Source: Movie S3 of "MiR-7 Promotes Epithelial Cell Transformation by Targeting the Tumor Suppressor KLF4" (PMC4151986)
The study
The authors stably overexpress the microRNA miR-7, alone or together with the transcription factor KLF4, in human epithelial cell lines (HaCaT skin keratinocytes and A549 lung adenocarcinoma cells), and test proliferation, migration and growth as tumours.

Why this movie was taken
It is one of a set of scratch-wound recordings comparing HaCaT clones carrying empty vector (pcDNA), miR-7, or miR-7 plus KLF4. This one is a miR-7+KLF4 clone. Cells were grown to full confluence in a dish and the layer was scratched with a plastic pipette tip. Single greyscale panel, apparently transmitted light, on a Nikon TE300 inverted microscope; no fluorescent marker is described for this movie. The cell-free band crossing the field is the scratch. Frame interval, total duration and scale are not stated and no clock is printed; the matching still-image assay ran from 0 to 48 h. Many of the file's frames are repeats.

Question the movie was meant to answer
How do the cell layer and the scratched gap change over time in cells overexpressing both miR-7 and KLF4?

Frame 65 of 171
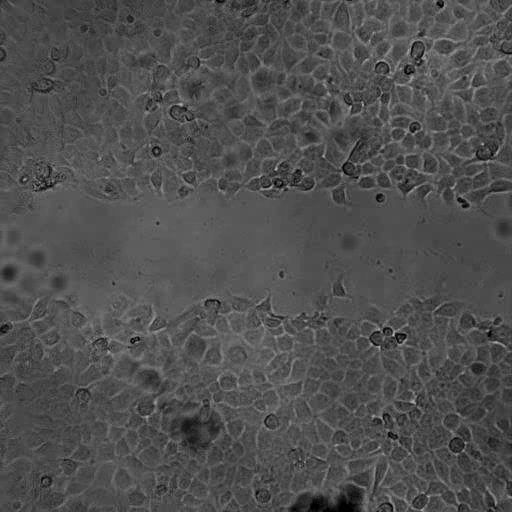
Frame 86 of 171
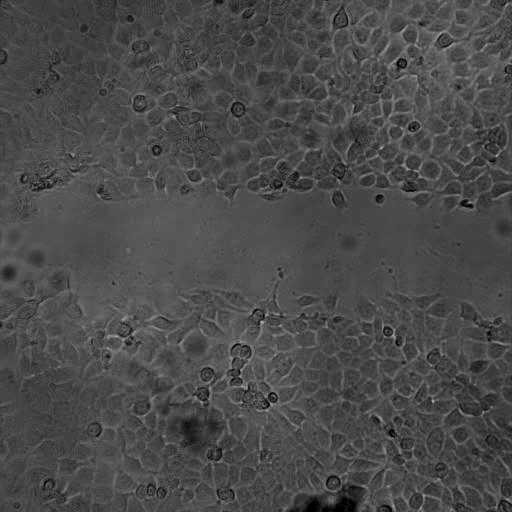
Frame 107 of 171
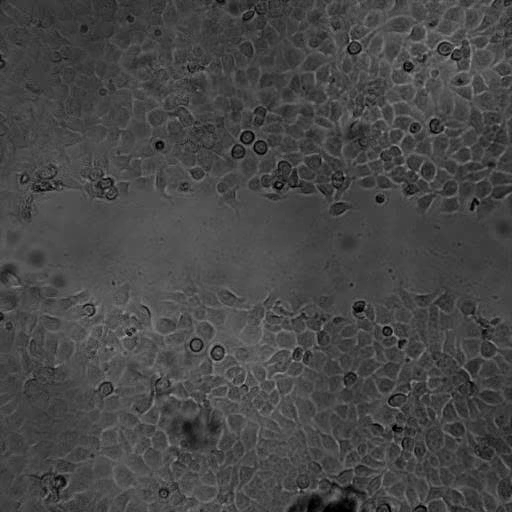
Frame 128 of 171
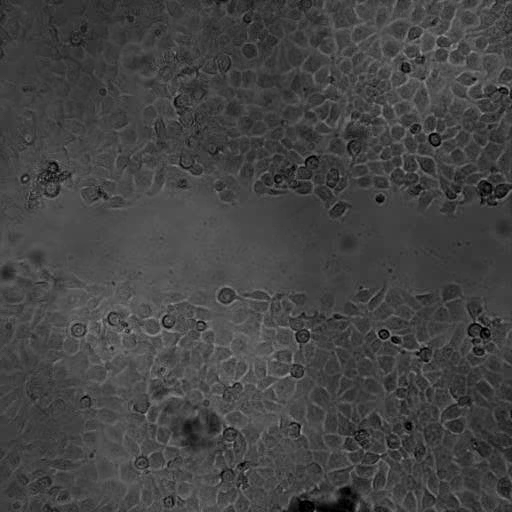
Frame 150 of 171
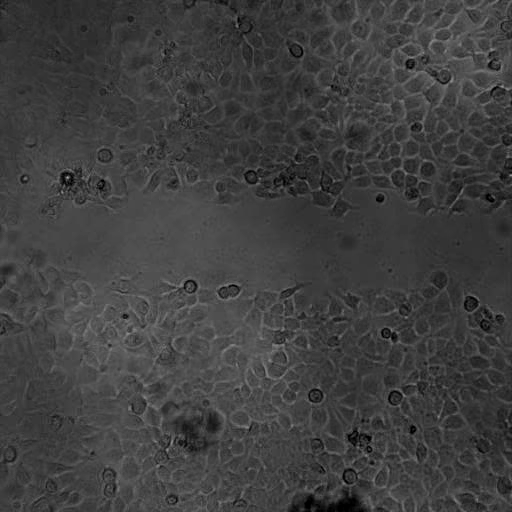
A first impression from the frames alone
A rounded cell with a long dark tail appears abruptly, its tail kinks and fades, and the body stays refractile without dividing or flattening. Seen: the body is not evident at frame 62. At frame 65 a refractile round body sits near the edge with a thick dark cord running back toward an out-of-focus spot in the sheet. The cord is fairly straight at frames 65 to 67, kinked by about 76 to 81 and nearly gone by 86. An oval refractile body remains at this place to the end, becoming more spindle-like late. Earlier notes do not explain it. Inference: it may be a cell sliding over or emerging from the sheet while trailing a tether or retracting rear, with the kink marking loss of tension. It stays refractile far longer than the doublets that flatten within a few sampled frames, so ordinary mitosis is a poor fit. Alternatives are an extruded differentiating cell, a cell caught in a fold, or a dead cell with a debris strand.

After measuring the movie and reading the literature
A round cell beside a dark cell border
In one scratched skin-cell sheet, a round cell appears between two pictures where a flat cell lay, touching a dark line that looks like its tail in one picture but is more likely the edge of a neighbouring cell.

Between two consecutive distinct images, a round refractile cell appears just behind the upper wound margin. This is one event in one movie of 40 distinct images; it falls between d14 (frames 60-64) and d15 (frames 65-68). The field is stable to 0.2 px. Ring contrast jumps from -0.90 to -2.36, beyond the first percentile of random sheet points (-1.93). The abrupt appearance is real.

The tests that would settle its nature (nuclei, height, minutes-scale imaging) cannot be done on this file. The one comparison available is partly against division. From d16 a paler lobe lies beside the round body and persists as a wedge-shaped neighbour, which could be a re-flattened sibling. But in four clear doublets elsewhere in the movie both lobes were dark when first seen, 4 of 4, and most of 15 other abruptly rounded bodies had flattened or gone within about six images. So I hold division and simple in-place rounding as about equally likely. A flat cell occupied the exact footprint at d13-d14, so the body need not have arrived from elsewhere, although a cluster of rounded cells 20-25 px away leaves that open.

The body is not constantly refractile: contrast is near the background tail over much of d22-d35, then rises at d36-d39. It is oval, then necked, then round, which argues against an inert corpse.

The cord is real but is probably not a tail. It is straight and touches the body in one image only. When the body moves 6-7 px, the cord's lower part stays within about 1 px; against my reading, its upper part shifts 1-5 px the same way and the bend coincides with that shift. Later the cord ends at the notch or passes the body, and outlines another cell beside an out-of-focus mound, whose edge carries equally dark lines at d21-d26 without the body. Dark lines ending near ring-like objects were flagged in all four other movies, with a few loose look-alikes by eye, but none with the full sequence.

Round cells persist for about 14 images in pcDNA and 23 in miR-7 HaCaT, one example each, so persistence is not particular to this clone.

The source paper uses Movie S3 only for slow closure; Figure 5 is too coarse for single cells, and Figure 2 concerns BrdU. The nearest paper, PMC7614879, describes sisters respreading unequally after division. What remains is one ordinary rounding event, of uncertain cause, beside a probably coincidental cell border.

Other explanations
(a) A rounded cell from the dying/rounded cluster 20-25 px up-right (d7-d12) moved in over the sheet cell, which is then the pale lobe: 20%. For: cluster present; crumpled dark material at d14 (350-372,137-155) is replaced at d15; pale second lobe. Against: body lies exactly in the resident's footprint; no intermediate seen. 
(b) First reader's reading, a cell sliding or emerging with a taut tail or retraction fibre that slackens: 15%. For: contact and straightness at d15; bend coincides with the 6-7 px body shift; upper cord also shifts. Against: lower end does not follow the body from d16; cord outlines another cell; similar lines recur without the body. 
(c) Dead cell with debris strand: 5%. For: dying material nearby, fluctuating contrast. Against: elongates and re-rounds over 25 images without fragmenting; no death marker. 
(d) Splice, drift or compression artefact: <1%; drift <=0.2 px and the body persists over independent images.

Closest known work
PMC7614879 (opened, passages read), nearest: in dividing MCF10A epithelial cells, Ras-V12 makes sister cells respread unequally (area ratio >=2 in 37%, against 2.5% of controls) because oblique spindles leave one daughter off the substrate; it resolves in the following interphase. Same, if the target divided: one sibling flat, one round. Differs: HaCaT, miR-7+KLF4, wound margin, much longer persistence, sibling identity unproven. 
PMC10165398 (opened): mitotic and detaching HeLa cells round within about 15 min and leave retraction fibres. Same: rounding faster than this sampling. Differs: no persistent round cell in a sheet. 
PMC4696517 (opened): MDCK mitotic cells round against or escape confinement and daughters return. Differs: one body stays round here. 
PMC12571905 (opened): crowded live cells shrink and extrude. Differs: the body stays in the layer; shrinkage not measured. 
PMC5849617 and PMC3441704 (listings only): keratinocyte delamination and shedding. 
Left as new: only an untested n = 1 example of a long-rounded cell near a HaCaT wound edge.

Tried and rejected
Automatic ring tracking for lifetimes: loses the target after d19 and picks up interphase cells and debris, so its counts are not used as rates. First distinct-image sheet used a wrong index; redone in a check. Two of five hand-picked mitosis strips (360,340 and 225,330) held no division. The abrupt-ring search (15 events) did not return the target itself, probably because its d14 footprint already gave some ring signal, so it is a comparison set and not a blind recovery; classification of its strips was by eye and unblinded. The elongated-feature search flags the cord in one image (length 21), unremarkable among 54 detections.

